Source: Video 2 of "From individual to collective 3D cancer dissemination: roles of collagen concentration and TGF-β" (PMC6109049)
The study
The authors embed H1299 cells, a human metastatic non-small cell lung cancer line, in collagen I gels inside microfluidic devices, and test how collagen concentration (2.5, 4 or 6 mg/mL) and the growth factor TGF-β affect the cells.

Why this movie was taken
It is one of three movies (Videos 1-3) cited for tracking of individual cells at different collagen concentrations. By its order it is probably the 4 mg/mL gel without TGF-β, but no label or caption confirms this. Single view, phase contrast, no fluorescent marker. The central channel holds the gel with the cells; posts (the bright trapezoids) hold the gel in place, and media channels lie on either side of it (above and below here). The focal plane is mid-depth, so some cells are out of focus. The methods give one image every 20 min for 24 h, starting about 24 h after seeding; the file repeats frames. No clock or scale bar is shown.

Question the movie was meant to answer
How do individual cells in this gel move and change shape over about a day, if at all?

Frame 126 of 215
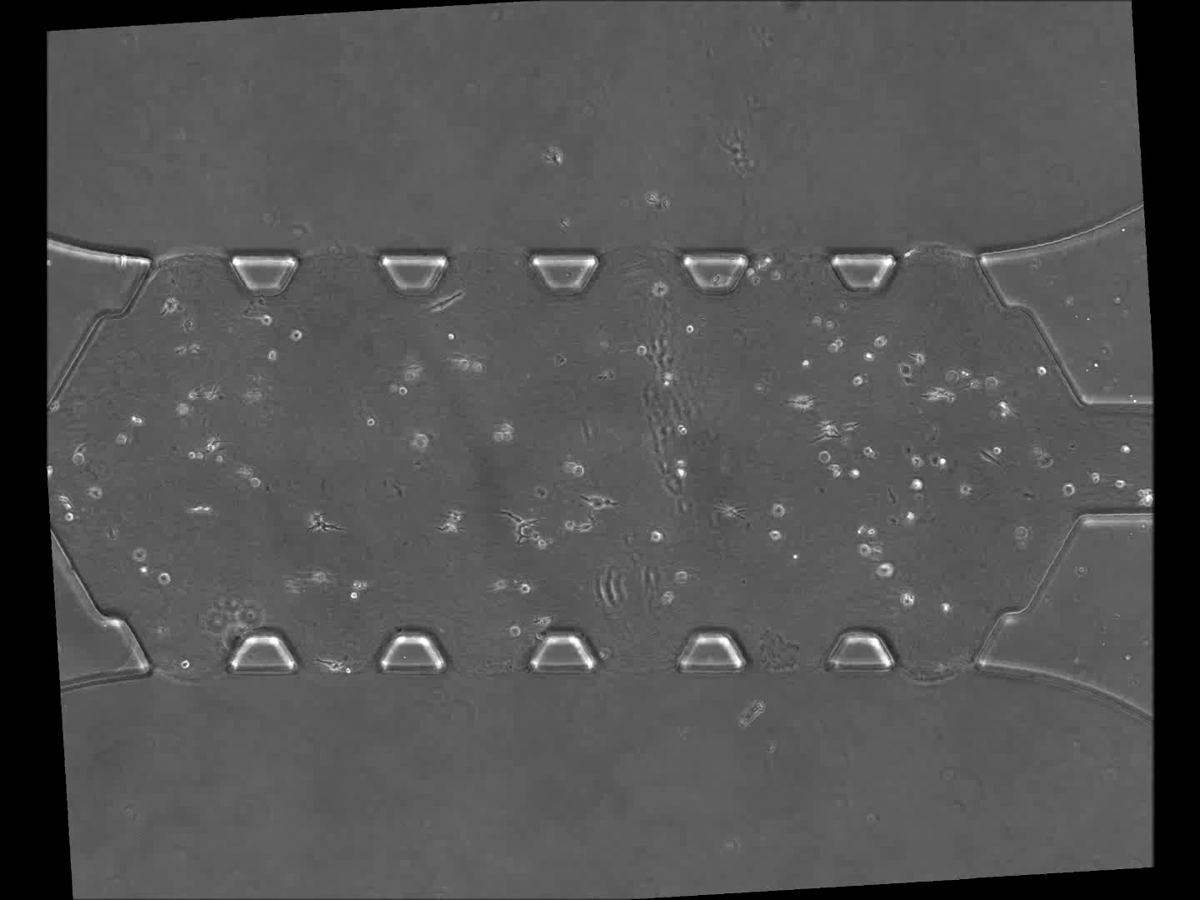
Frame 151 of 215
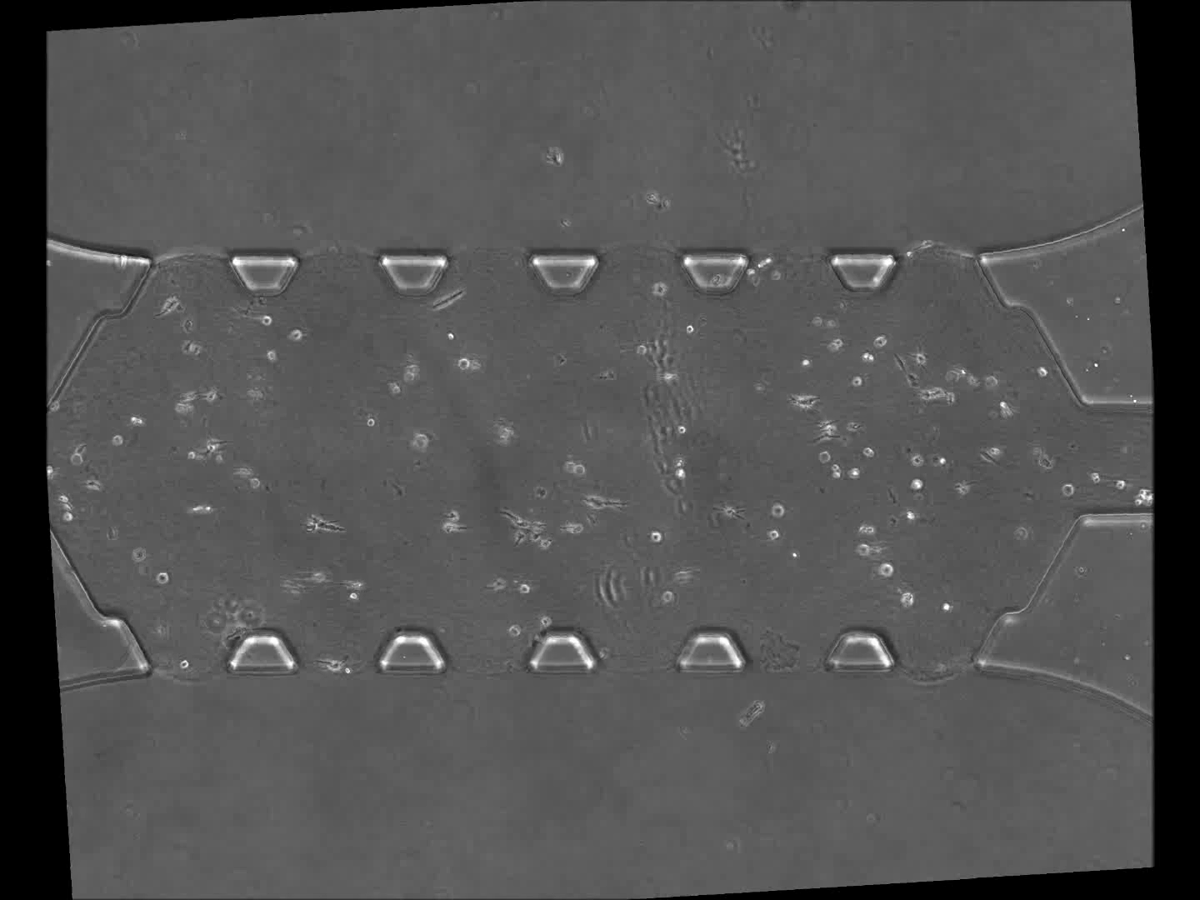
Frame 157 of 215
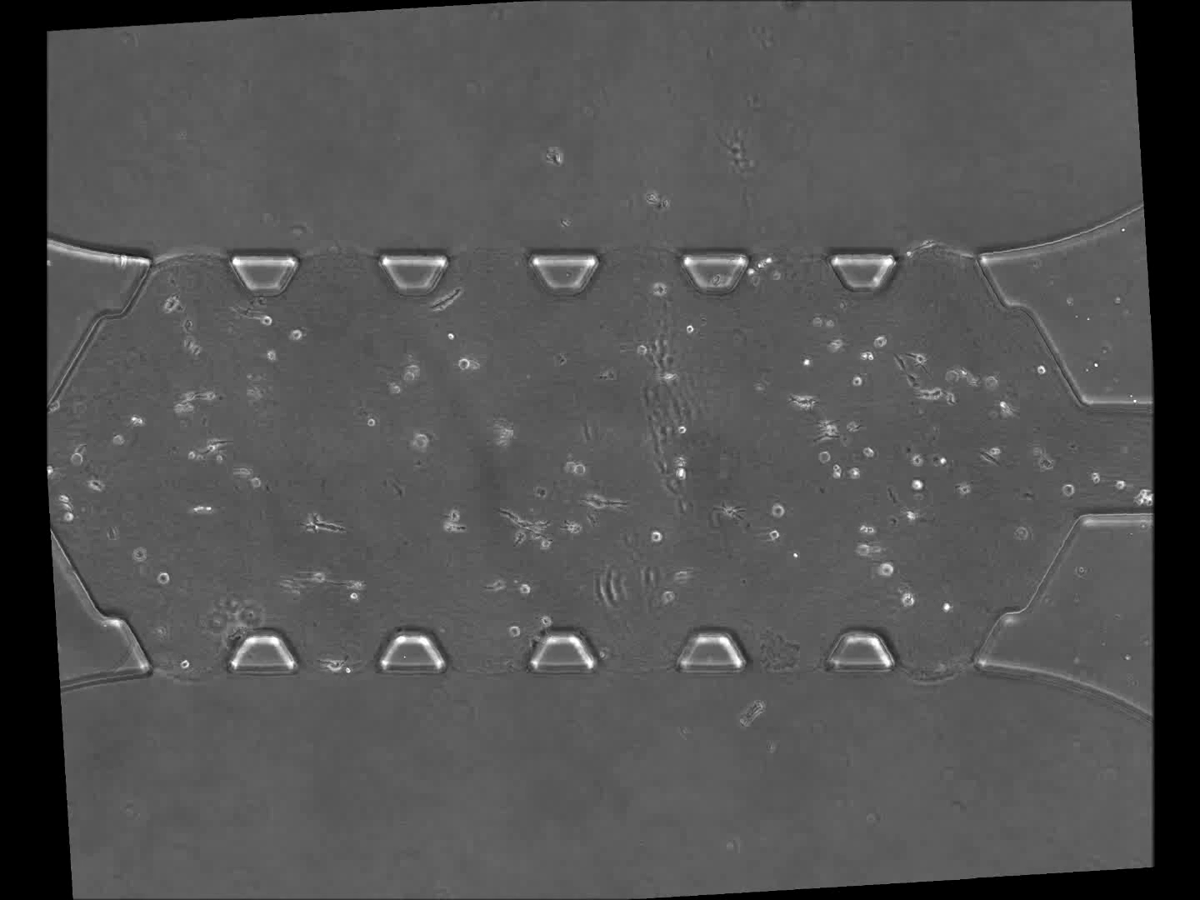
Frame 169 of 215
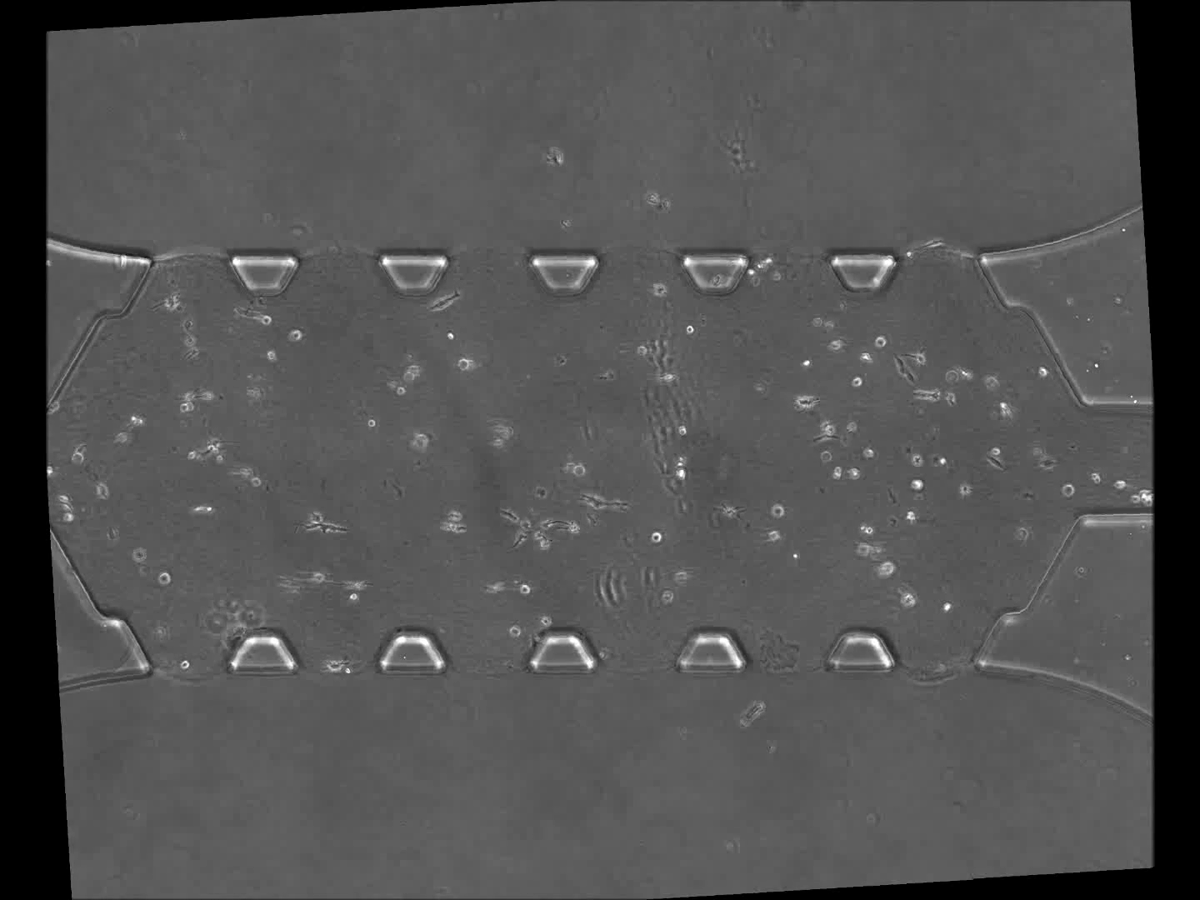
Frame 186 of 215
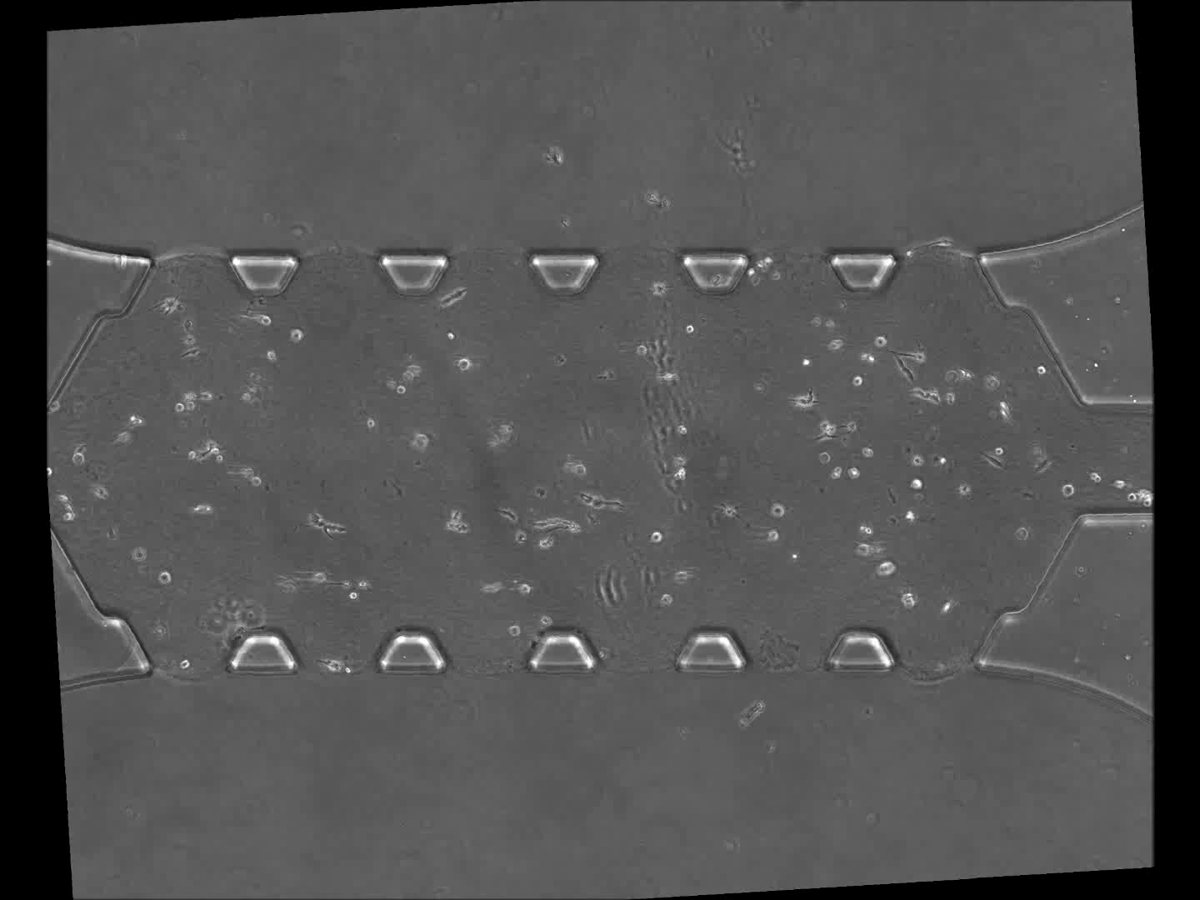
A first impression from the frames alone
A tethered edge cell slides out about two cell widths, then snaps back along its tether. Seen: a compact cell draws out along the interface, stays joined by a thin thread to a bright body left near the post, and is farthest out around frames 181-193. By frame 198 it has given back most of that ground, and by frame 211 it is stretching outward again. The outward move takes hours, but the return takes no more than a few images. Established: a cell whose front loses grip can be pulled back by actomyosin or elastic tension stored in an anchored tail. Inference: the interface may be an easier path than the gel pores, with the rear anchor limiting travel. The bright body could be a sister cell, a rear adhesion remnant or debris. This adds a distinct mode, failed escape by tether recoil, to the expected pore-limited arrest.

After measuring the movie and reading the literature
Edge cell crawls out, then partly returns
One cancer cell at the rim of a collagen gel crept out on a thin tail and then came most of the way back within three images; two of three other rim cells tracked moved as far in three images, so the return need not be an elastic snap, but pulling along the tail cannot be excluded.

What cannot be tested comes first: nothing here measures tension in the tail, and images 20-29 min apart hide anything quick. There is one such cell.

At the upper rim of the gel, beside the fifth post, a compact bright object stays near the post for 120 frames. Around frames 130-133 it separates into a small body that stays put and a cell that spreads along the gel-medium interface. The cell advances with a thin thread behind it, is farthest at frames 186-189, is most of the way back by frame 198, rounds up, and sets out again. The first reader's description holds.

The file repeats each image four or five times, giving about 50 images. The cell goes out 23.4 px in 13 images and back 18.5 px in three, with steps of 5.1, 4.5 and 8.9 px; a second tracker agrees, at 21.5 px. The front withdraws first, then the body follows. Anchor, post and interface fringe hold still within 0.4 px.

Is it recoil along a tether? Two of three other edge cells tracked covered at least 18.5 px in three images: one in Video 1, which shuttles out and back twice with no thread resolved, and one in this movie, which moved one way along the rim. The third did not. Speed alone therefore does not require recoil, and the largest step comes last, unlike a passive spring. Other measurements go the opposite way. The return is 3.4 times faster than the advance, against about 1.5-1.9 in the two Video 1 cycles. It follows the tail, and no comparison cell in this same movie reversed. Video 1 is also another gel. I put plain reversal with the tail attached at about 60%, and pulling along the tail, mostly active, at about 25%. Whether the bright body is a sister cell, fragment or debris is open.

Video 3 shows no such excursion at its edges; Videos 4-6 show clusters without an edge.

The source passages read, Figures 1, 2, 3, 7 and 8, and the supplement text do not report it; speeds and trajectories are pooled and Methods favour fully embedded cells. The nearest paper opened, PMC9395190, already describes cells moving back and forth along a line in cell-derived matrix; PMC5436877 describes oscillating melanoma cells; PMC6414652 describes forward jumps by matrix recoil. What is left as new is the setting, in one cell.

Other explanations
1. Recoil or active actomyosin pulling along an anchored tail (about 25%, mostly active pulling; passive snap a small part). For: thread, fixed anchor, front lets go first, asymmetry 3.4 versus 1.5-1.9. Against: spread over three steps, last step largest, speed reached by 2 of 3 other edge cells. Needs 1-2 min imaging, tail cutting or inhibitor; cannot be run here.
2. Rounding before division drives the return (about 7%). For: round cell at frames 198-202. Against: it elongates again by frames 206-215 and no daughter is seen before the file ends.
3. Gel slack, flow, drift, focus (under 4%). Against: anchor, post and fringe hold within 0.4 px. There are no beads, so a fine strand moving with the cell cannot be excluded.
4. Compression or repeated frames (under 4%). Against: the event spans about 20 distinct images and two trackers agree.
Separate question, identity of the bright body: sister cell joined by an intercellular bridge, shed fragment, debris or dead cell. For a sister: one object becomes two at frames 130-133. Against: it is very small and never spreads or moves. Unresolved without a nuclear stain.

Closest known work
Nearest, passages read: PMC9395190. 3T3 cells in cell-derived matrix: some move back and forth about a central position, and nucleus-free fragments reverse direction in kymographs (mean period 36 min). Same: repeated reversal on a line. Differs: cell type, matrix, no gel edge, finer sampling. Left as new: only the setting (H1299 cell at a collagen-medium edge, small fixed body at the tail end), in one cell.
PMC5436877 (passages read): melanoma cells on post arrays, persistent, random or oscillatory polarity. Same: alternation along a guiding axis. Differs: 2D topography.
PMC6414652 (passages read): slingshot migration; rear adhesions fail, matrix recoils, cell jumps forward, also seen in collagen. Differs: here the front withdraws, the cell goes backward, and no fringe displacement is seen.
PMC4623072 (passages read): used only for device dimensions.
Abstract openings only: PMC10881163 (abrupt trailing-edge retraction), PMC6627020 (nuclear recoil in pores).

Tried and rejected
Repeated frames as cause of the snap: rejected, three true image steps. Drift or gel recoil: rejected. Background-difference centroid of a check: biased by the vacated area and far edge pixels, replaced by checks. Grey-level profile across the tether: weak signal, used cautiously. Blob linking over all cells: dominated by static texture (median step 0-1 px); only 0.28% of main-movie links exceed 8.9 px, which would make the last return step rare, but this is not a clean cell-speed distribution. Upper-left main cell: track reliable only to about frame 60, where two structures follow. Video 1 lower-right event at frames 163-215 (bright element leaves a round cell, spreads, rounds up beside it): similar, not tracked, may be overlapping cells. Searches in checks gave nothing used.

